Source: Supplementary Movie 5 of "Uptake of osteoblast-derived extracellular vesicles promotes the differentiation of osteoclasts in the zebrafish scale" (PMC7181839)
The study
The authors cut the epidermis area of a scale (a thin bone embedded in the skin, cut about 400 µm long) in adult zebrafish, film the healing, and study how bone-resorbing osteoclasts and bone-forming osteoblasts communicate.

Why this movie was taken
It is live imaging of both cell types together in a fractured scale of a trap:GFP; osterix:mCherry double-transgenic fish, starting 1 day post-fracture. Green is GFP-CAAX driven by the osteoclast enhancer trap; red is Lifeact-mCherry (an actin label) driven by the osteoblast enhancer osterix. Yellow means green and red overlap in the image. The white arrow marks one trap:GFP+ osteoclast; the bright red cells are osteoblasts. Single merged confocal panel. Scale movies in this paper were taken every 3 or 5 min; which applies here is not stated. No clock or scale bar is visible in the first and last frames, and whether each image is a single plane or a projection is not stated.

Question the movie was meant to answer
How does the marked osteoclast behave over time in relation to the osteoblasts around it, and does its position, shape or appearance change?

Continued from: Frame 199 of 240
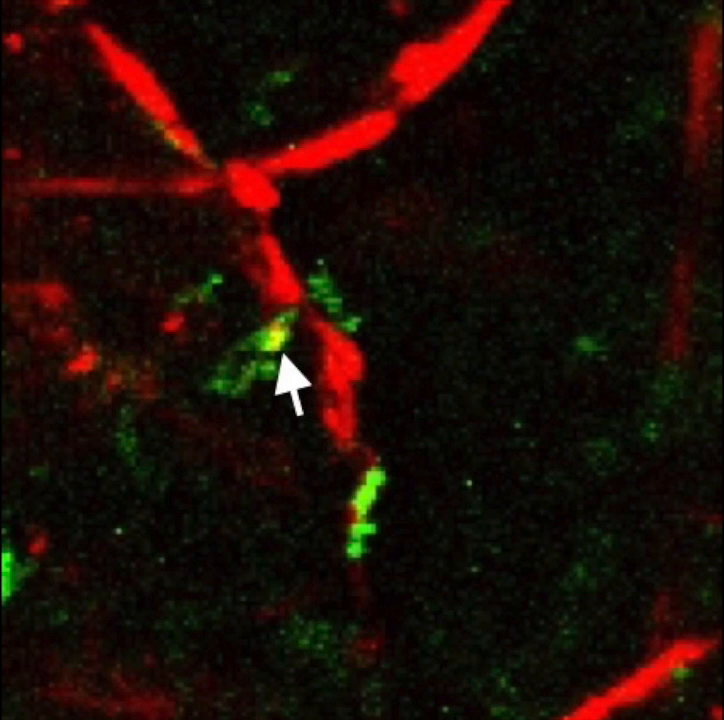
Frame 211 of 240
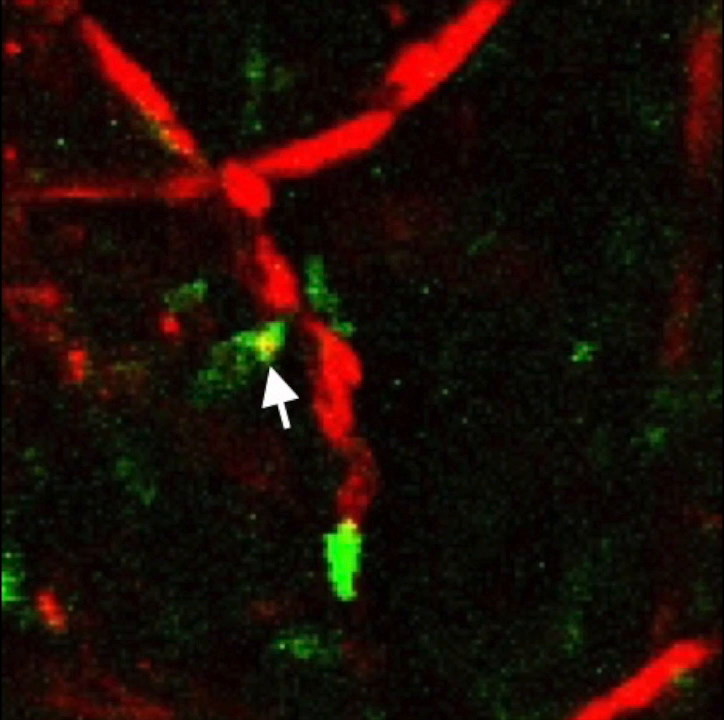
The marked osteoclast appears to be drawing its Lifeact-mCherry-containing spot away from the osteoblast joint. GFP first gathers brightly around the spot while the fan narrows to a loop; the neck toward the joint then shortens, leaving a small dark gap, and the fan fades to a grainy sheet. The spot ends up smaller but inside the GFP, slightly farther from the joint even after allowing for drift. This favours uptake of an osteoblast fragment or vesicle over a fixed process lying beneath, which I had left open because the spot was not advancing. Still, the move is small, spans two real steps, and a thin neck may have left focus.

The bright lobe keeps crawling along the osteoblast process: its front broadens, its rear catches up, and it contracts into one compact block. The process it vacates now shows more clearly, with overlap left only at the lobe's rear, again suggesting stacking on a track rather than carried material.

Another, larger Lifeact-mCherry body appears beside the distant trap:GFP cell without overlapping it, so labelled bodies keep turning up near this cell.

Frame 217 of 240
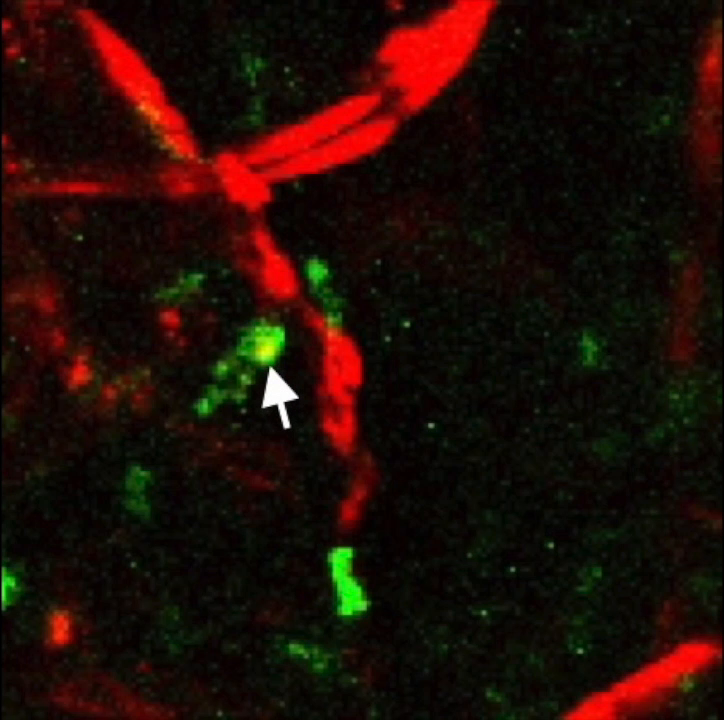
The marked osteoclast is rounding up around its Lifeact-mCherry-containing spot, now clear of the osteoblast joint. Its GFP brightens into a compact body surrounding the spot on all sides, and the dark gap to the strand widens slightly, while the grainy sheet behind it condenses into a beaded tail, probably by cortical contraction and retraction. A spot that stays with the cell as it withdraws again favours uptake of osteoblast material, but a single real step without depth information cannot prove it is inside.

Across the strand, the GFP chain gathers into a bead at its junction end and still touches the bulky osteoblast.

The bright lobe has crawled past the well-labelled part of the osteoblast process, stretching into a kinked rod and losing its rear overlap, so that overlap was probably stacking. It has not left the track: it now lies over the dim, thin far end of the same process, seen there before the lobe arrived.

The second Lifeact-mCherry body moves away from the distant trap:GFP cell, so such bodies can pass without being taken up. Doubled osteoblasts reappear at the junction while a neighbouring strand stays single, which leaves both sample movement and two side-by-side cells possible.

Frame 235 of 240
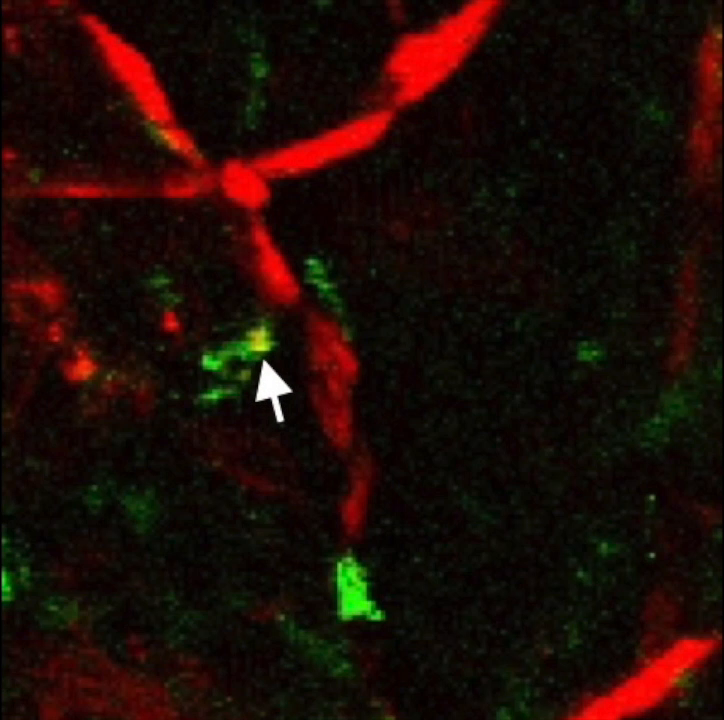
The marked osteoclast keeps its Lifeact-mCherry-containing spot while the rest of the cell spreads again. Its compact body loosens into a grainy sheet, hollows, then opens into two bright prongs pointing away from the strand, so the rounding was brief. The spot stays at the strand-facing end, separated from the osteoblasts by a dark gap that hardly changes. Surviving such reshaping supports retained osteoblast material, but the spot travels no farther and dims slightly, so a structure above or below remains possible.

The bulky osteoblast dims and broadens by the end while the junction osteoblasts stay bright, probably through tilt or focus, though local actin loss is possible. The GFP chain beside it smooths, then frays.

The bright lobe contracts and puts out a foot with little advance, remaining over the dim far end of the osteoblast process. The second Lifeact-mCherry body travels on, away from the distant trap:GFP cell, and leaves view, in contrast to the spot that stays with the marked osteoclast. The doubled osteoblasts become single, again favouring sample movement.

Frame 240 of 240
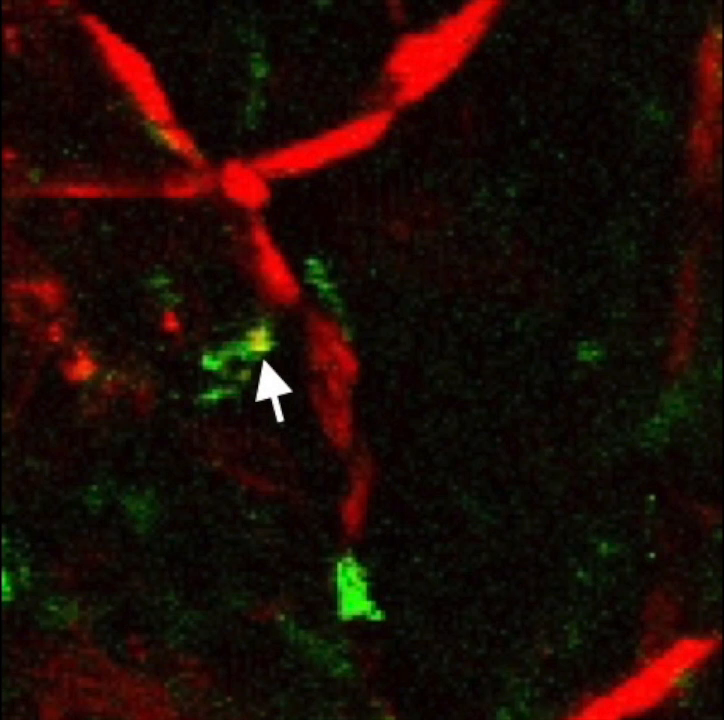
Neither the osteoclast nor the osteoblasts visibly change here. The closing images repeat the same moment, so this does not show that the osteoclast has paused.

The marked osteoclast ends separated from the osteoblast strand by a dark gap, with its Lifeact-mCherry-containing spot at the strand-facing end and its two prongs pointing away. The contact I called a lasting anchor was therefore long-lived but releasable, unless a thin neck persists out of focus. A second, fainter patch of overlap lies between the prongs, which could be more osteoblast material or weak signal from another depth.

Taken together, the osteoclast remodelled at an osteoblast joint, then drew away with osteoblast-derived label, probably a fragment or vesicle it took up. Such uptake could pass osteoblast signals or clear debris, but this movie tests neither function, nor resorption. Proof that the label is internal would need depth-resolved images.

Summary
In a healing scale, osteoblasts rebuild bone while osteoclasts clear matrix, so contact or exchange between them could coordinate repair. Times are frame numbers. The movie holds 40 time points, each shown for six frames; at 3 or 5 minutes apart it would span roughly two to three and a quarter hours.

The osterix-driven Lifeact-mCherry osteoblasts kept their arrangement, apart from drift and probable focus shifts. At frame 1 the marked trap:GFP osteoclast sat on their strand with processes on one side. It repolarised by frame 31, then extended and withdrew arms around a contact where two osteoblasts meet, probably through local actin protrusion and contraction. A bright trap:GFP lobe, possibly a separate cell, a fragment or a daughter, passed this contact around frames 115–127 and moved along the strand until about frame 217.

Label overlap at the contact rose and fell until about frame 175. By frame 187 a Lifeact-mCherry spot had budded just beyond the end of one osteoblast, within the osteoclast's GFP and still linked to that osteoblast. The Lifeact link faded (193), the GFP neck to the strand broke or left view (211), and the spot stayed with the cell as it rounded (217) and spread again (235–240).

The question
The movie answers partly. The marked osteoclast clearly changes shape, remaining at the osteoblast joint while remodelling (frames 1–175), then separating from the strand (187–240). Its appearance also changes: overlap is first confined largely to the contact (157), then appears as a discrete spot off the strand (187–199), and stays with the cell across the gap (211–240). The spot's distance from the osteoblast's end roughly doubles between frames 187 and 211, a little over one spot-width of travel, and then stays about the same. The best reading is that the osteoclast took up Lifeact-mCherry-containing osteoblast material. Uptake itself is not resolved, and without depth information an osteoblast process above or below remains possible, though the lost link makes it less likely. In mice, vesicles from mature osteoblasts promote osteoclast formation [PMC8873258], and osteoclasts touching osteoblasts are non-resorptive [PMC5775424]; this movie does not test signalling or resorption.

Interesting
The bright lobe travels along the bulky osteoblast and the thin process beyond (127–217), ending over that process's dim far end. Osteoblasts, or the groove they probably line, may guide osteoclasts. The movement is clear; the guidance and the lobe's identity are uncertain. Depth-resolved tracking with nuclear labels, before and after osteoblast ablation, would test both.

Two distant trap:GFP cells approach and become one compact, brighter ball (31–55), with their total GFP roughly kept. This may be osteoclast fusion during healing. The joining is clear; membrane fusion is not shown. Two-colour mosaic osteoclasts with a nuclear label would test it.

A round Lifeact-mCherry body reaches that joined cell (97–115), overlaps it (133), lies partly and then fully within its outline (145–151) and is gone by 157. A second body passes by and leaves (211–235). Osteoclasts may collect loose osteoblast fragments as well as material from attached cells. Confidence is low to moderate, as drift in depth could explain the loss. Fast three-dimensional imaging with lysosome and cell-death markers would test this.

A trap:GFP chain remains beside the bulky osteoblast after the marked cell separates (211–240). The osteoclast may leave membrane behind, suggesting exchange in both directions. Confidence is low, since it could be a hidden arm or another cell. Photoconverting single osteoclasts would distinguish these.

